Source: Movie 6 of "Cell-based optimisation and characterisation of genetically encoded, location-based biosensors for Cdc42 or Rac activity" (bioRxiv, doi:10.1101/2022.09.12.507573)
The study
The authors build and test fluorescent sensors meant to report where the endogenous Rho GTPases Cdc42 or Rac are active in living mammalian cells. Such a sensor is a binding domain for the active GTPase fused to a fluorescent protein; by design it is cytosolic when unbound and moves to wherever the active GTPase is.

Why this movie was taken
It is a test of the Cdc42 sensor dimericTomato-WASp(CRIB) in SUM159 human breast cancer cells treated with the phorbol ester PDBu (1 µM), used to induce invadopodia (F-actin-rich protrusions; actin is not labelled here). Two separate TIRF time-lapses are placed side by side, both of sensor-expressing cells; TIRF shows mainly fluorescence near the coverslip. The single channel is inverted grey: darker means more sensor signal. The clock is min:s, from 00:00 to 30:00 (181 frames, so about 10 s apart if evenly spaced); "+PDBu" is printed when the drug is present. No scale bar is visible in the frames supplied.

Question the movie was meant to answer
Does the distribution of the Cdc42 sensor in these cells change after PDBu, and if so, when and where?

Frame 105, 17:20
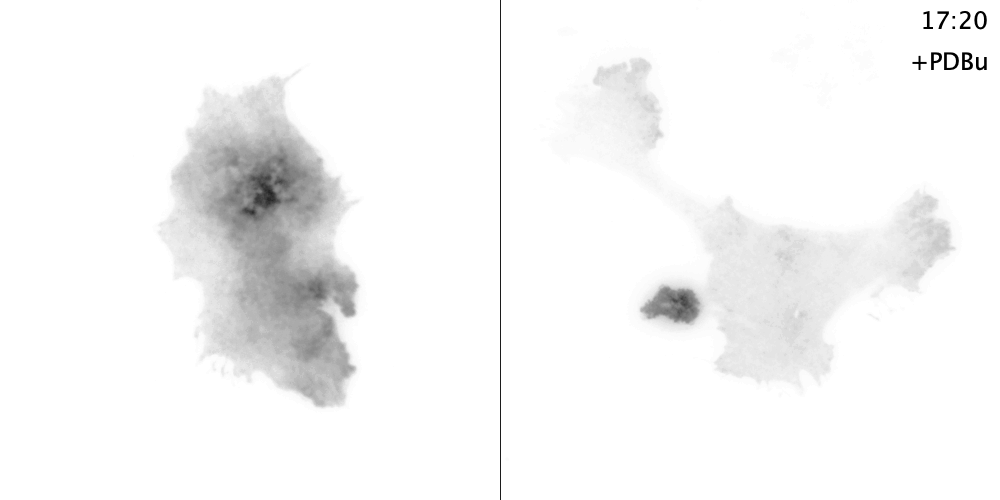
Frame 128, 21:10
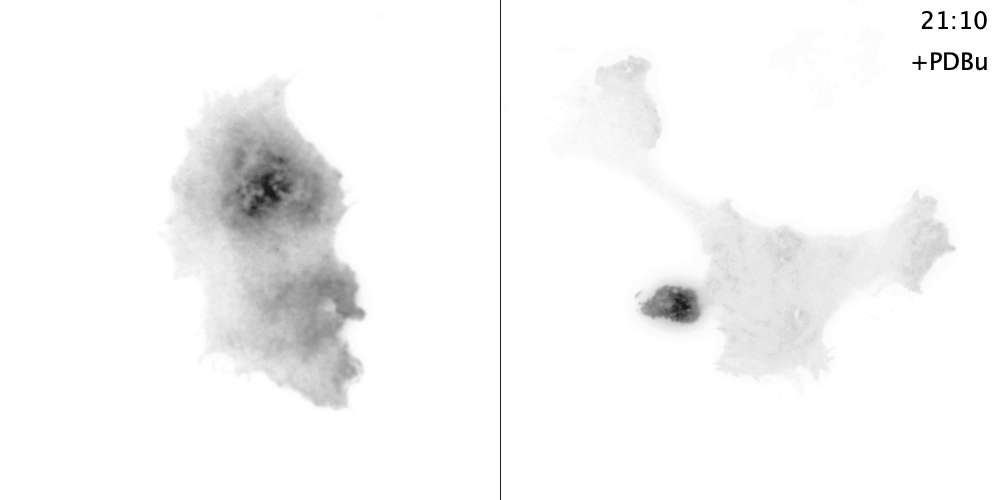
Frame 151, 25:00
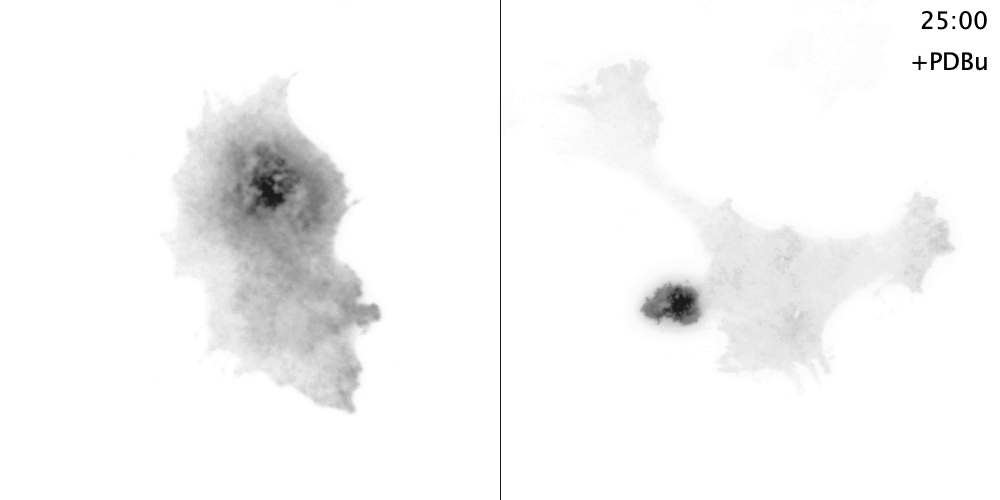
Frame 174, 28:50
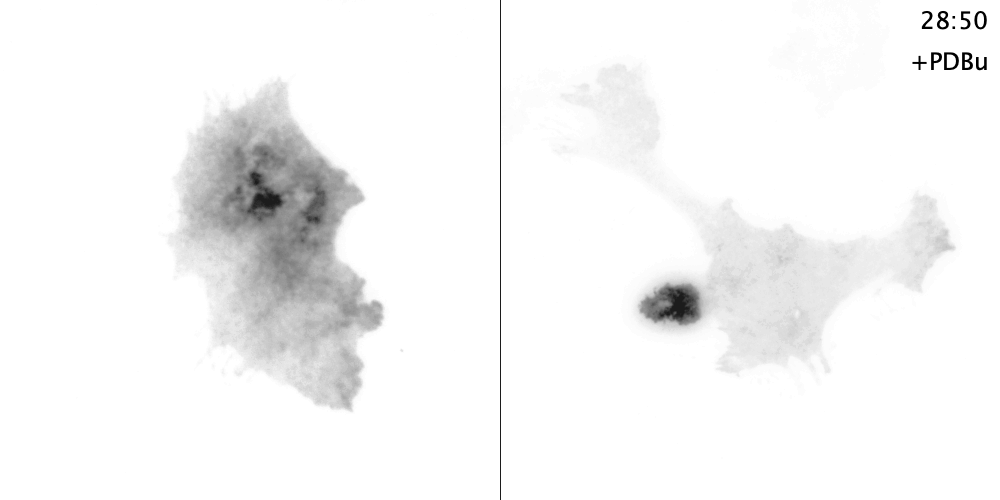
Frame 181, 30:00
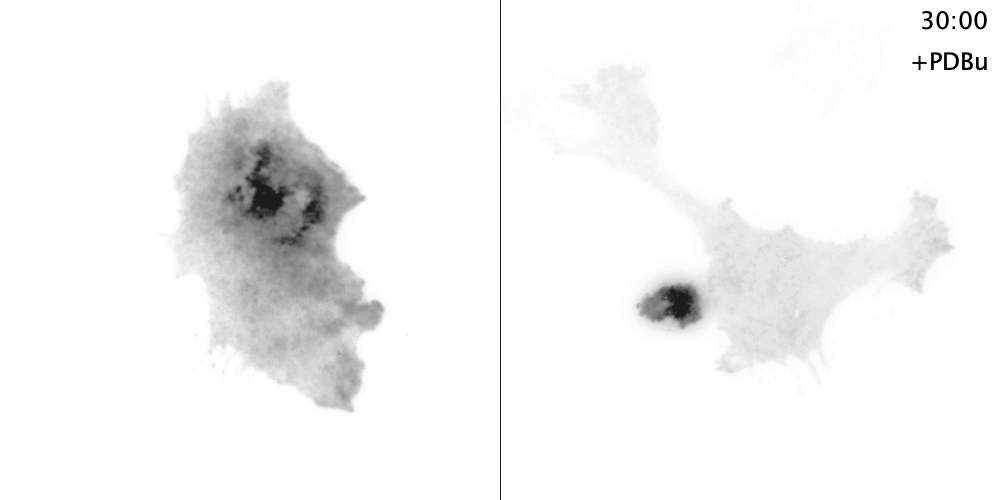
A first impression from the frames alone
A second set of Cdc42-sensor grains forms a curved arc around the core, separated from it by paler membrane, where a diffuse crescent lay minutes earlier. Seen: a diffuse crescent lies on this flank at frames 128 to 139, separated from the core by a slightly paler band. Speckles appear there at about frames 160 to 165, distinct grains by 170, and a beaded arc partly encircling the core by 181. The core regrows at the same time, so it has not simply slid sideways. Inference: the pale band could be a zone where Cdc42 activity is inhibited or refractory (local GAPs, or actin-dependent negative feedback), which sets a preferred distance for new sites. That would make this a self-organising rosette and not a random new invadopodium. Alternative: the arc follows a rim of close membrane contact around a raised zone.

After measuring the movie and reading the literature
Second curved Cdc42 cluster forms beside first
In one of three drug-treated breast cancer cells, a second, curved group of bright Cdc42-sensor spots appeared in place about 8 micrometres beyond the first cluster, inside a patch that had been brightening for minutes; why a paler strip lies between them is untested.

After PDBu the broad cell gathers its Cdc42 sensor into its upper half, where a granular core forms, while the lower half empties. Does a late second set of grains on the right flank reveal a spacing rule?

What could not be tested comes first. There is no actin, membrane, nuclear or GAP marker in this cell, so whether the grains are invadopodia, and any mechanism, is inference. A link to the advancing cell edge failed: the raw correlation of 0.77 was two rising trends, and detrended it is near zero.

The observation holds, as one event in one of three sensor cells. A faint crescent becomes measurable between frames 111 and 129 and settles 46-48 px from the core. Grains resolve inside it, clearly from frame 170, and form a beaded arc of about 95 degrees by 181. Arc signal rises from 107 to 180 while the far cell does not brighten. By the Fig. S5F scale bar it lies about 11 um from the core centre and 8 um from its border (my estimate).

The inhibitory, self-spacing reading is not supported, though it is not excluded. The grain-free belt exists only on this flank; the upper and left sectors carry grains at the same radius, and a left satellite sits at 34 px. The strip stays well above its earlier level. Several measurements lean the other way: the strip dips about 8% as the arc appears and drops to 0.9 of other directions, before partly recovering; glow from bright clusters could mask a further fall; and the arc is concentric with the core.

The simplest account is a second patch of sites nucleating inside an already sensor-rich territory, about 60%. Membrane shape remains a serious rival: the flank was relatively pale even before the drug, although the difference disappeared at frames 126-145, and the untagged control brightens at its ruffled margin.

The other two sensor cells make contiguous clusters without a gap, but near edges or in a narrow lobe, where there is little room for an arc.

The paper shows this cell in Fig. S5F, ending at 25:00, before the arc; its text reports only spatially restricted accumulation. The nearest opened work describes concave and circular podosome rosettes arising de novo or by fission and outward-moving ventral rosettes in breast cancer cells. The related ARHGAP17 paper could not be opened. I score this as a real, modest, single new case of a known kind. Decisive test: sensor, F-actin and a membrane marker together, in many cells, for an hour.

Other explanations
1. Self-organised rosette with an inhibitory or refractory moat (first reader), about 15%. For: (a)-(d) above, a persistent grain-free belt on the flank. Against: not isotropic, satellite at another distance, 0 of 2 other sensor cells. Untested: GAP or F-actin in the strip.
2. Membrane topography or close-contact rim (nucleus, organelle, fold), about 20%, possibly combined with the best reading. For: small pale hole beside the arc; flank is already slightly pale before the drug (strip/other directions 0.87, frames 1-10, and 0.57 at 61-70); untagged control brightens at its ruffled or blebbed margin. Against: that ratio returns to 0.98-1.00 at 126-145, so the strip is not permanently dim; arc is granular and brightens while the strip is roughly constant. Needs a membrane marker.
3. Outward travelling wave, or fission of the core, about 4%. For: peak shifts outward 4-8 px; core loses its upper limb. Against: trough fixed at 32 px, no grains cross the strip; upper limb lies in another sector.
4. Focus, gain, drift or bleaching, about 1%. For: whole-cell mean rises from 72 to 81, and arc and strip fluctuate together (detrended r 0.59). Against: far cell stays 14-18 while the arc rises; arc-far r -0.03.

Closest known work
Nearest opened: PMC5765046 (passages), podosome rosettes in Src-transformed fibroblasts arising de novo or by fission, with circular and concave forms. Same: new curved assemblies. Differs: actin label, Src-transformed cells. Left as new: one Cdc42-sensor arc after PDBu in a breast cancer cell, preceded by a diffuse crescent.
PMC4370635 (passages): ventral rosettes in MDA-MB-231 expand outward as waves, Rac1/WAVE-dependent. Same: curved ventral structures in breast cancer cells. Differs: ours grows in place.
PMC8756770 (passages): the Cdc42 GAP StarD13 and Cdc42 activation appear mutually exclusive in invadopodial structures. Makes local exclusion plausible; the passages read show no several-micrometre moat.
PMC10234108 (passages): published source paper, reports accumulation only.
PMC9794838 (ARHGAP17 and Cdc42 at invadopodia, same groups): not in the open collection, so not read; most likely place for similar movies.
PMC4377574 (not opened, abstract only): invadopodia indent the nucleus; bears on topography.

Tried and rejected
Edge-driven arc: raw r 0.77 (its printed label 'detr' is wrong) vanished on detrending, -0.01 and 0.05, no consistent lag; withdrawn. A strip that never falls: withdrawn, it dips about 8% then recovers. Fixed all-round spacing: rejected for this cell. Arc following the edge: fits less well than concentricity with the core. Travelling wave: rejected. Global brightness change: rejected. My grain detector also fires on texture in Movie 7 and on cell edges, so movie comparisons are visual only and early grain counts at r 40-60 px are not used.

